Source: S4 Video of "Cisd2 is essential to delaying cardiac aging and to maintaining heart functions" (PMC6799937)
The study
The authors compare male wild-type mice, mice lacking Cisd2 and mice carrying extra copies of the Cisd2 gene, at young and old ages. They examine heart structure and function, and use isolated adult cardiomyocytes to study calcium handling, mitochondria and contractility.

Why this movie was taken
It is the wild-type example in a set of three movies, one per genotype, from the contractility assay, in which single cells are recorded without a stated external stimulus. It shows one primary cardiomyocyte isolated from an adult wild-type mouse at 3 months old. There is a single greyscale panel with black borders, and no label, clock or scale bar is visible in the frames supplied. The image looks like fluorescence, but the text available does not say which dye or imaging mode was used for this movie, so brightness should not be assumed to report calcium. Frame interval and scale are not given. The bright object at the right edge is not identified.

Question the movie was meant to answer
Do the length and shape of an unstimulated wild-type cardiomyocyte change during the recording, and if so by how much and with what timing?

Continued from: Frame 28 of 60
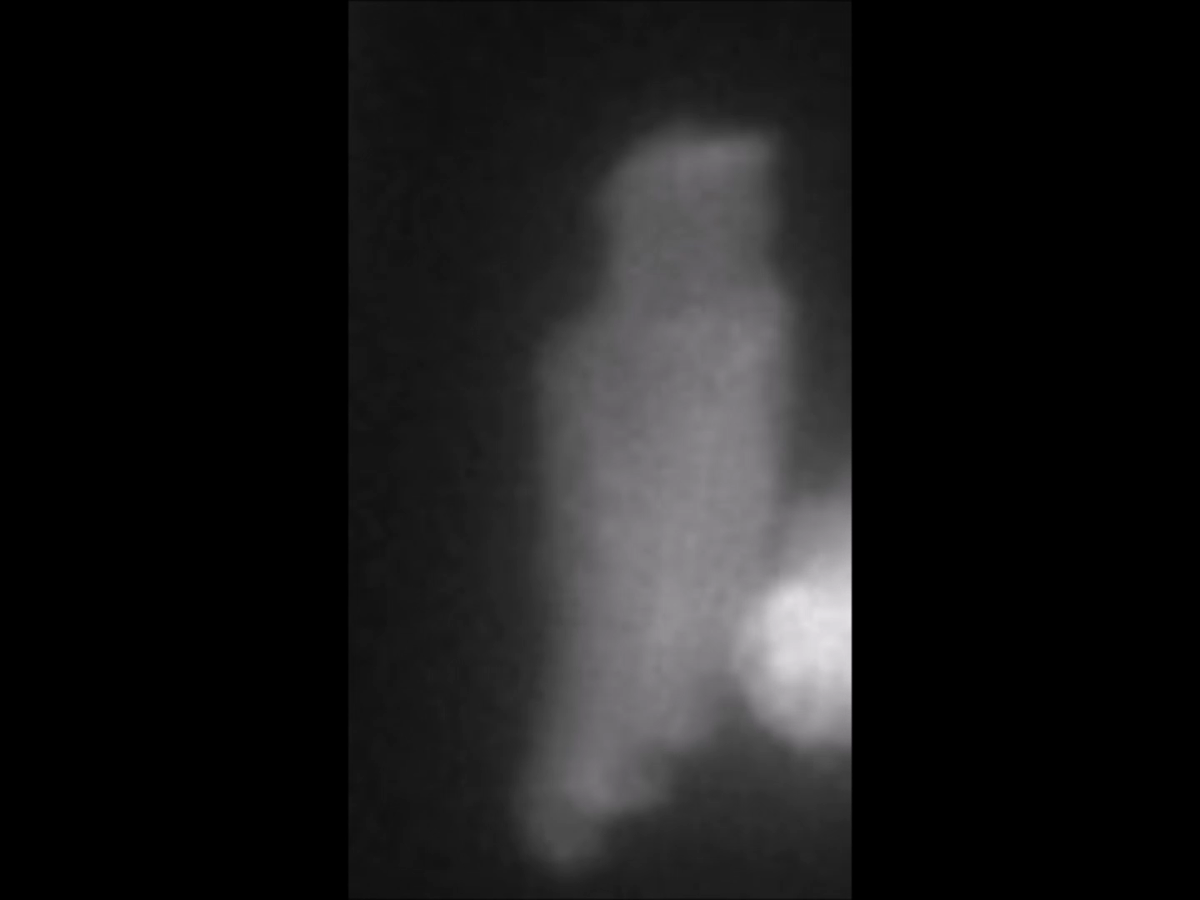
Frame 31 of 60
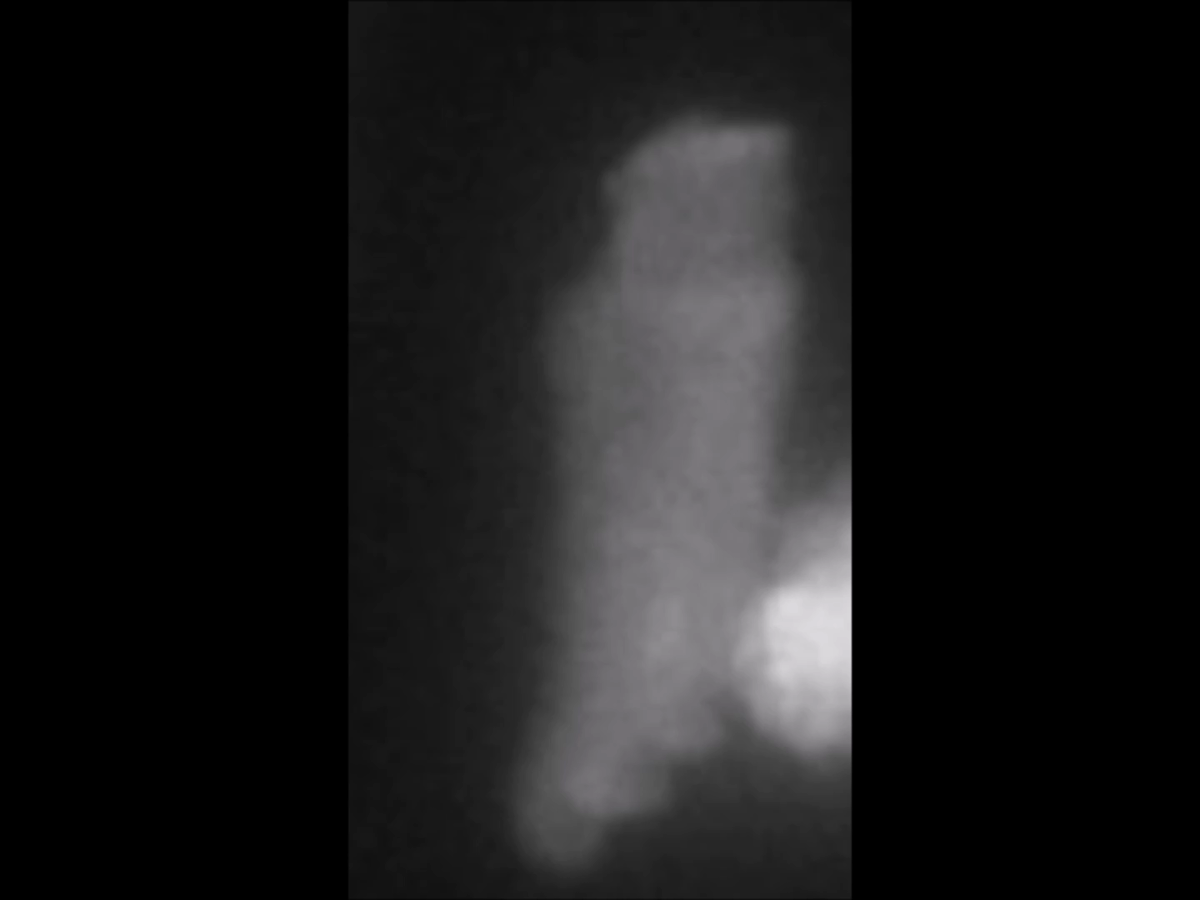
The myocyte is relaxing from its third contraction, mostly through its body. By frame 31 the body below the shoulder is about a tenth thinner and close to its relaxed length. The outer-flank shoulder moves outward nearly twice as far as the shoulder on the object's side, reversing the unequal shortening of frame 28, and the free end swings back.

End-to-end length recovers only about 2% of the 6-7% lost, because the tip advances less than either shoulder and the segment beyond them becomes about a tenth shorter and slightly wider. That segment may still be contracting while the body relengthens, as a calcium wave travelling toward the free end could produce. Tilt could also foreshorten it, although its edge is now sharper. This differs from the second relaxation, when the segment moved out almost as a unit.

In the body, calcium is probably being cleared and crossbridges detaching. Three reversible contractions of the body argue further against its hypercontracture, but incomplete recovery of overall length leaves the end of this one unresolved.

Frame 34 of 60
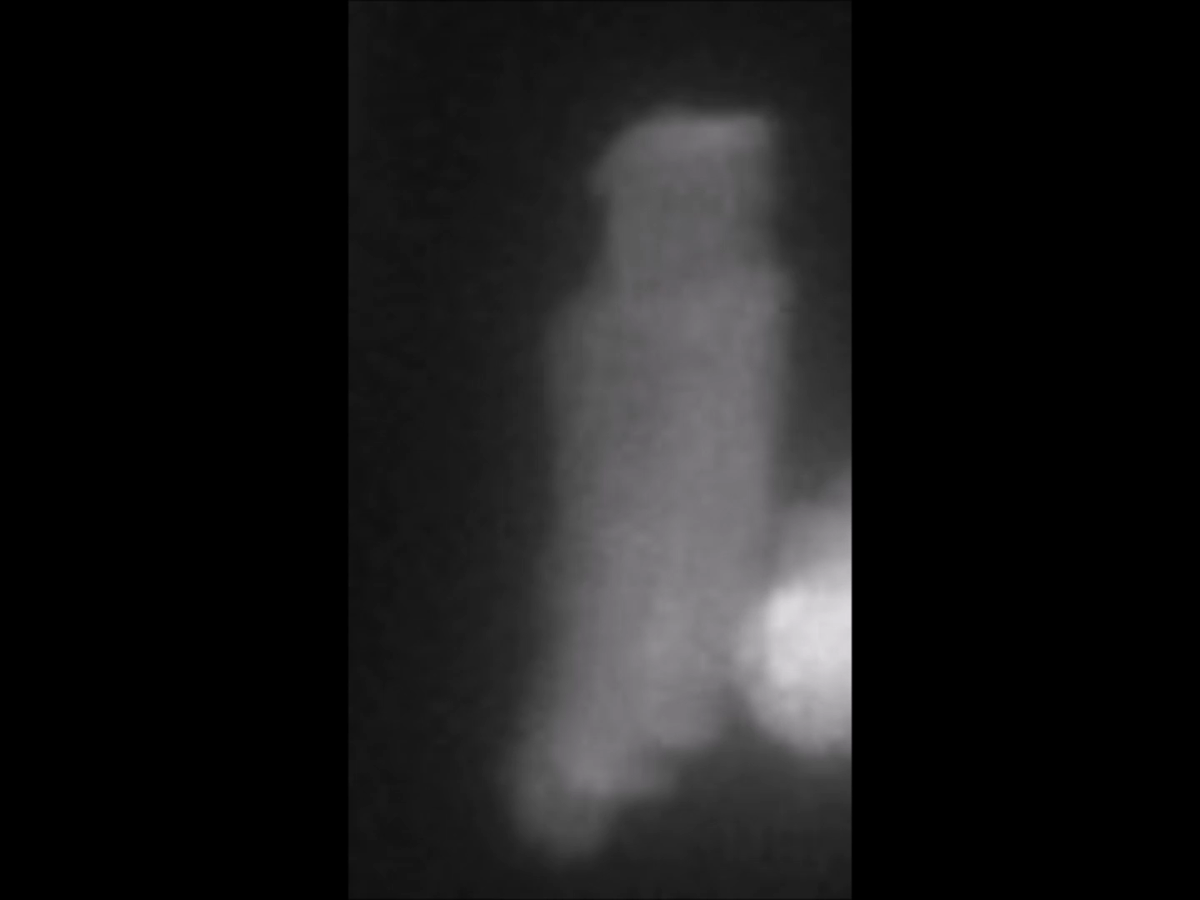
The opposite end of the myocyte is probably starting to contract again before the whole cell has relaxed. Its tip pulls in by nearly 2% of cell length, the lower body bulges toward the outer flank and brightens as thickening would make it, and the object beside the cell stays put. The same inward pull and bulge opened the second contraction at frame 19, before the region near the shoulder shortened, which fits local calcium release at that end or the start of a wave from it.

End-to-end length falls by only about 1%, because the object-side flank of the segment beyond the shoulder extends by about 6%. Crossbridges there are probably releasing late as calcium falls, which supports delayed relaxation of that segment, although it hardly narrows and tilt could still contribute.

The outer-flank shoulder slips back slightly and the free end swings toward the outer flank, as it did during the third contraction. The body near the shoulder barely thickens, however, so a fourth contraction of the whole cell is not established, and slipping or pivoting on the dish could also explain the bend.

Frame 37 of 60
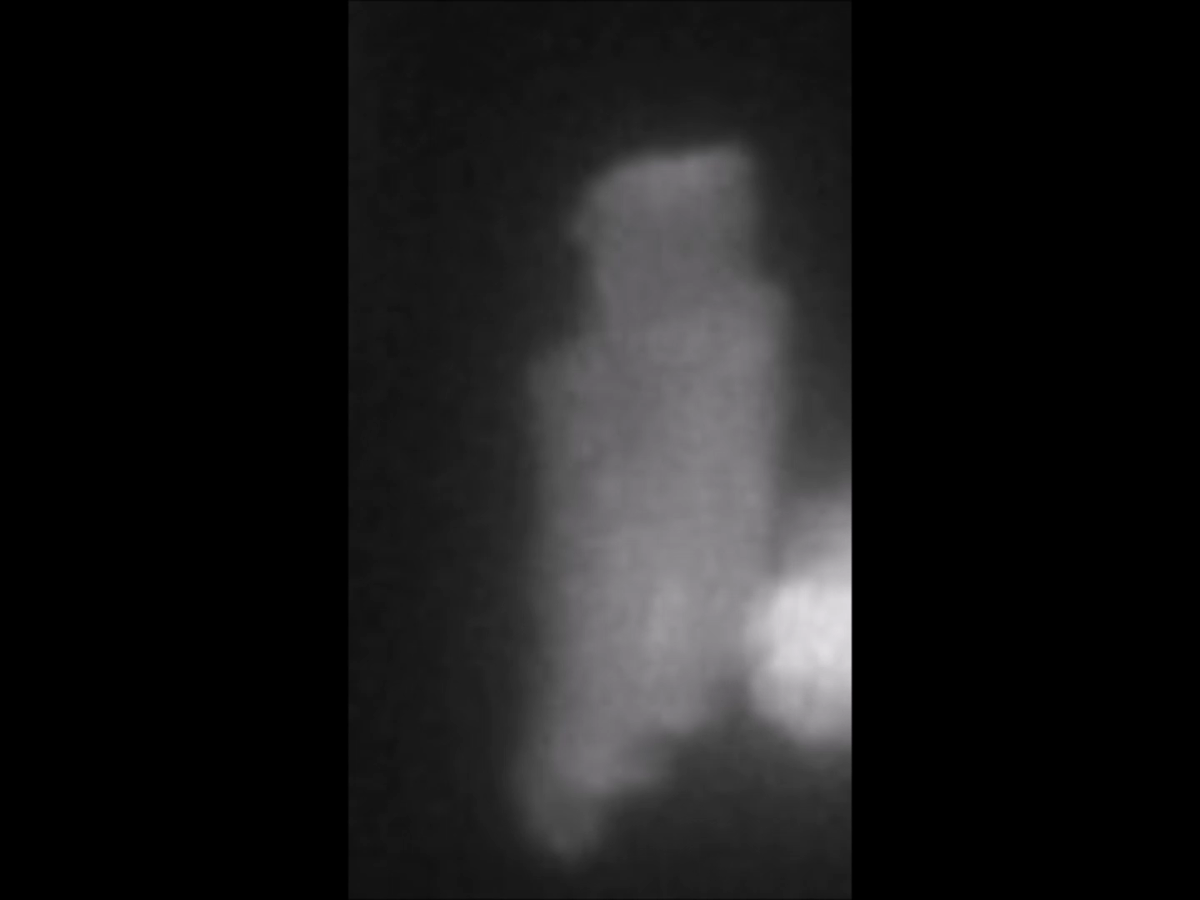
The myocyte contracts a fourth time without stated pacing. Between the pictures at frames 34 and 37 it becomes 5-6% shorter end to end, and the body below the shoulder is roughly a tenth thicker. The outer-flank shoulder retreats about twice as far as the one beside the object, while the narrow segment beyond follows almost as a unit. Crossbridges are therefore probably shortening mostly the body, especially its outer flank. The free end is no blurrier, so defocus is unlikely to explain the change.

The same flank dominated the third contraction, which fits a fixed cause such as uneven attachment or myofibril arrangement, although calcium release could repeatedly begin there. The pull at the opposite end by frame 34 may have been an early, local start, as it was in the second contraction; the opposite tip does not draw in further now.

Taking the main shortening as onset, this interval is again 6-12 frames, so the irregularity I inferred rests on the longer first gap alone. Repeated reloading and release by the sarcoplasmic reticulum could give this timing, as could spontaneous action potentials.

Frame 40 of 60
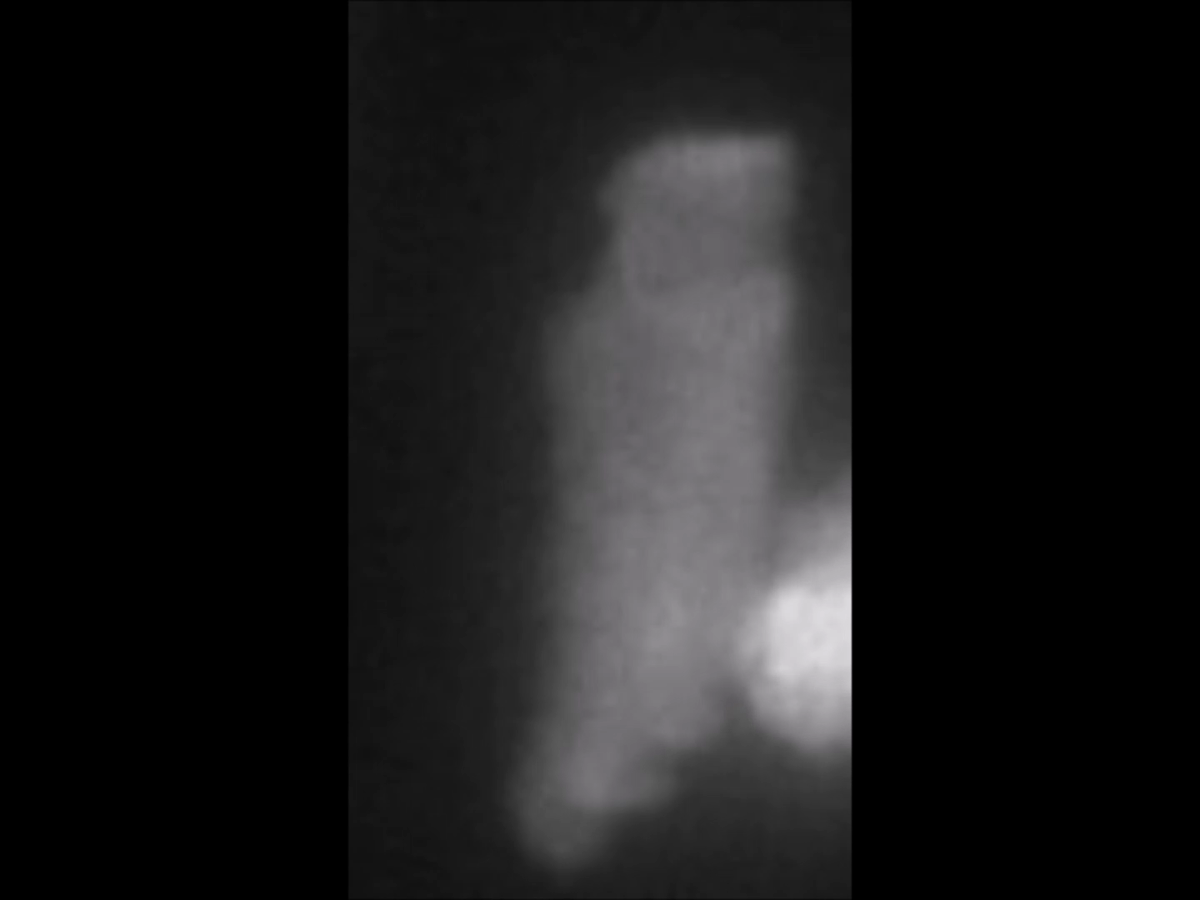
The myocyte is relaxing from its fourth contraction, again mostly through its body, which thins by 7-8% while end-to-end length recovers almost 5%, close to what it lost by frame 37. Falling cytosolic calcium is probably detaching crossbridges while titin recoils.

The outer-flank shoulder moves outward more than twice as far as the shoulder beside the object, and the free end swings toward the object's side, reversing the contraction's asymmetry. The free end advances less than the outer shoulder, so the segment beyond looks shorter without narrowing, much as at frame 31. Calcium may fall later there, or tilt may foreshorten it. Repetition favours a fixed regional property or attachment over a chance wave.

Measured from the start, recovery is not complete: the body is still 3-5% shorter than at frame 1, and the narrow segment almost 30% shorter and about a fifth wider, leaving the cell about 12% short overall. Each picture is held for three frames, so plateau length, relaxation speed and small differences in beat timing cannot be trusted.

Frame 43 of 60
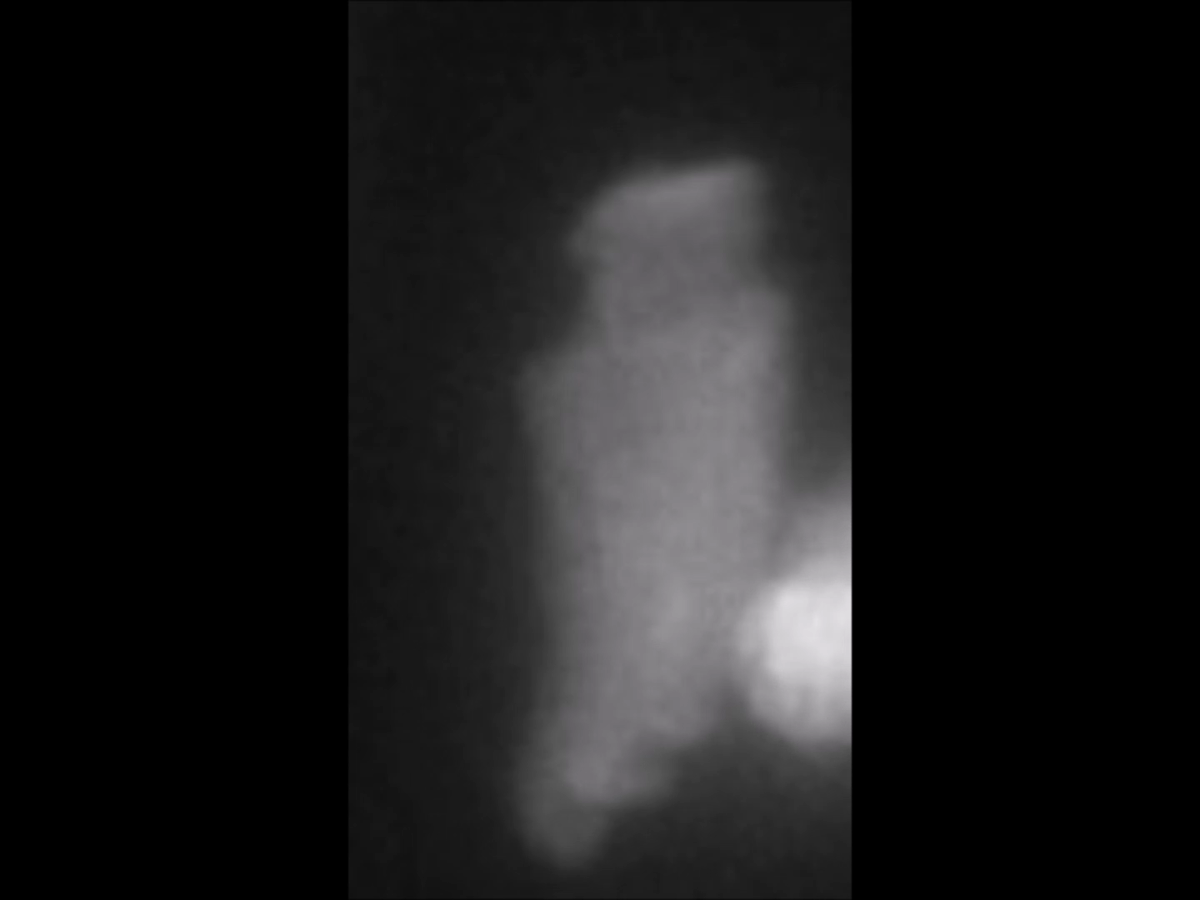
The myocyte contracts a fifth time without stated pacing, again mainly through its body. Between the pictures at frames 40 and 43 it becomes 5-6% shorter end to end and nearly a tenth thicker below the shoulder. The outer-flank shoulder retreats roughly twice as far as the one beside the object, and the segment beyond swings toward the outer flank almost as a unit, while the opposite tip hardly moves. The outer-flank edge is sharper, so defocus is not producing the shortening.

This is the third contraction with that clear bias, which further favours fixed attachment or myofibril arrangement, though release starting repeatedly at one site remains possible.

Onset follows the fourth by 3-9 frames, possibly sooner than the earlier 6-12, but only one new picture in three frames makes that uncertain. Shortening of similar size suggests that releasable calcium had largely recovered, probably through SERCA reloading. Shape still cannot separate spontaneous release from a spontaneous action potential.

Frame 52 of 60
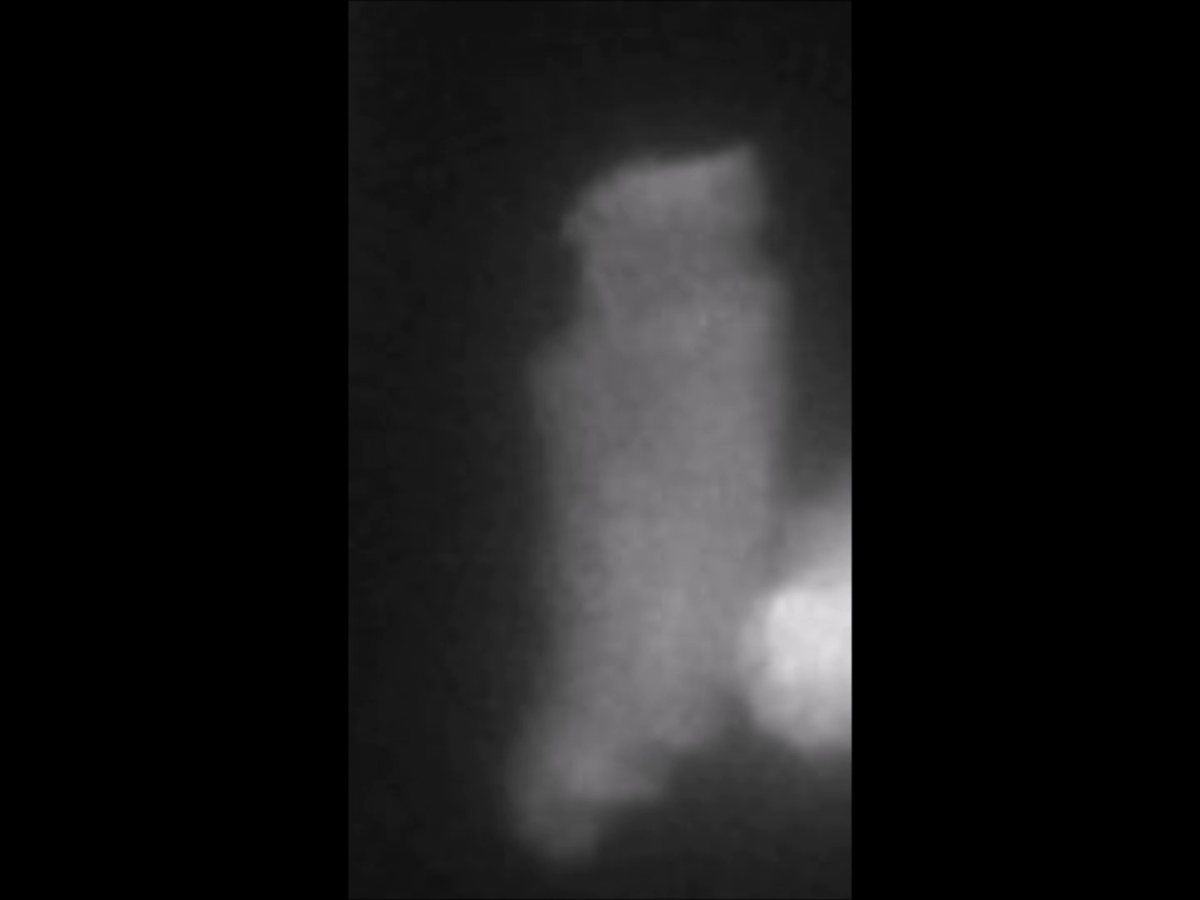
The myocyte does not relax fully in this interval: its outer flank stays shortened in the pictures at frames 46, 49 and 52, while the flank beside the object relaxes, shortens and relaxes again. The outer shoulder keeps within about 1% of cell length of its contracted position and the body stays nearly as wide as at frame 43. The object-side shoulder and corner of the free end move out by frame 46, back in by frame 49 and out again by frame 52. End-to-end length changes by only about 2% each way, less than half a normal contraction.

This is therefore a partial sixth contraction on the object side at most, laid over a fifth that has not ended on the outer flank. Calcium may be clearing later on that flank, or crossbridges there may be detaching slowly, while the other flank is activated again. Attachment could also hold the outer side. The outer flank might instead have relaxed and shortened again between pictures.

Whichever holds, the two flanks are now out of step, which a single action potential acting on a uniform cell would not predict, and which keeps the outer-flank bias alive. Shape cannot show the calcium.

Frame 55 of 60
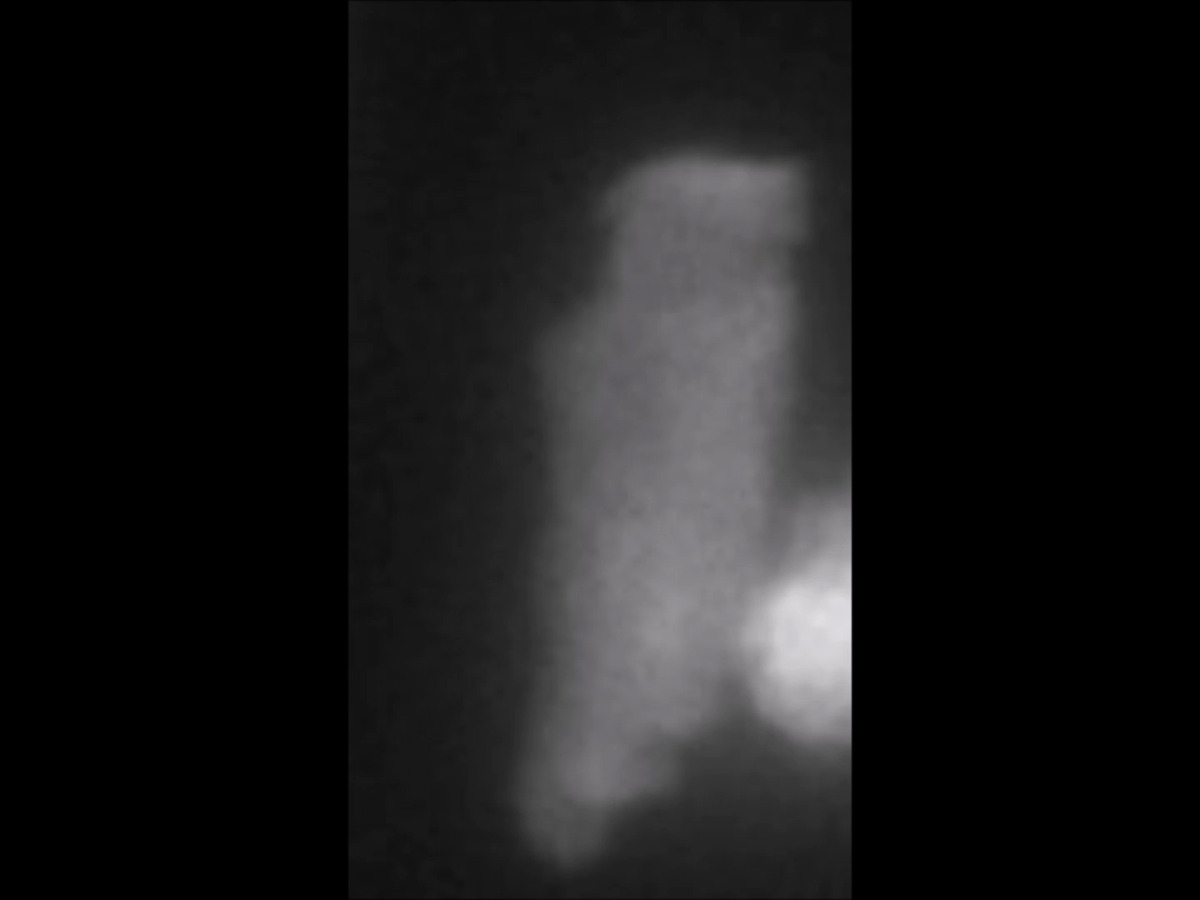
The myocyte is relaxing along its outer flank at last. By frame 55 the outer-flank shoulder moves outward, lengthening that side of the body by roughly 7%, while the shoulder beside the object barely shifts lengthwise. The free end therefore swings toward the object's side, mid-end length rises by 2-3%, and the body thins by about 5%. The opposite tip hardly moves.

This is the pattern of the third and fourth relaxations, and it ends a shortening of that flank present in every picture since frame 43. The outer-flank bias gains support, whether from attachment, myofibril arrangement or locally prolonged calcium.

Crossbridges on that flank are probably detaching as calcium falls, with titin recoil straightening the cell. The free end is as sharp as before, so defocus does not explain the swing, though a little tilt cannot be excluded. Relaxation is still incomplete: the cell is about 14% shorter than at frame 1, and its body remains wider. No further contraction is visible.

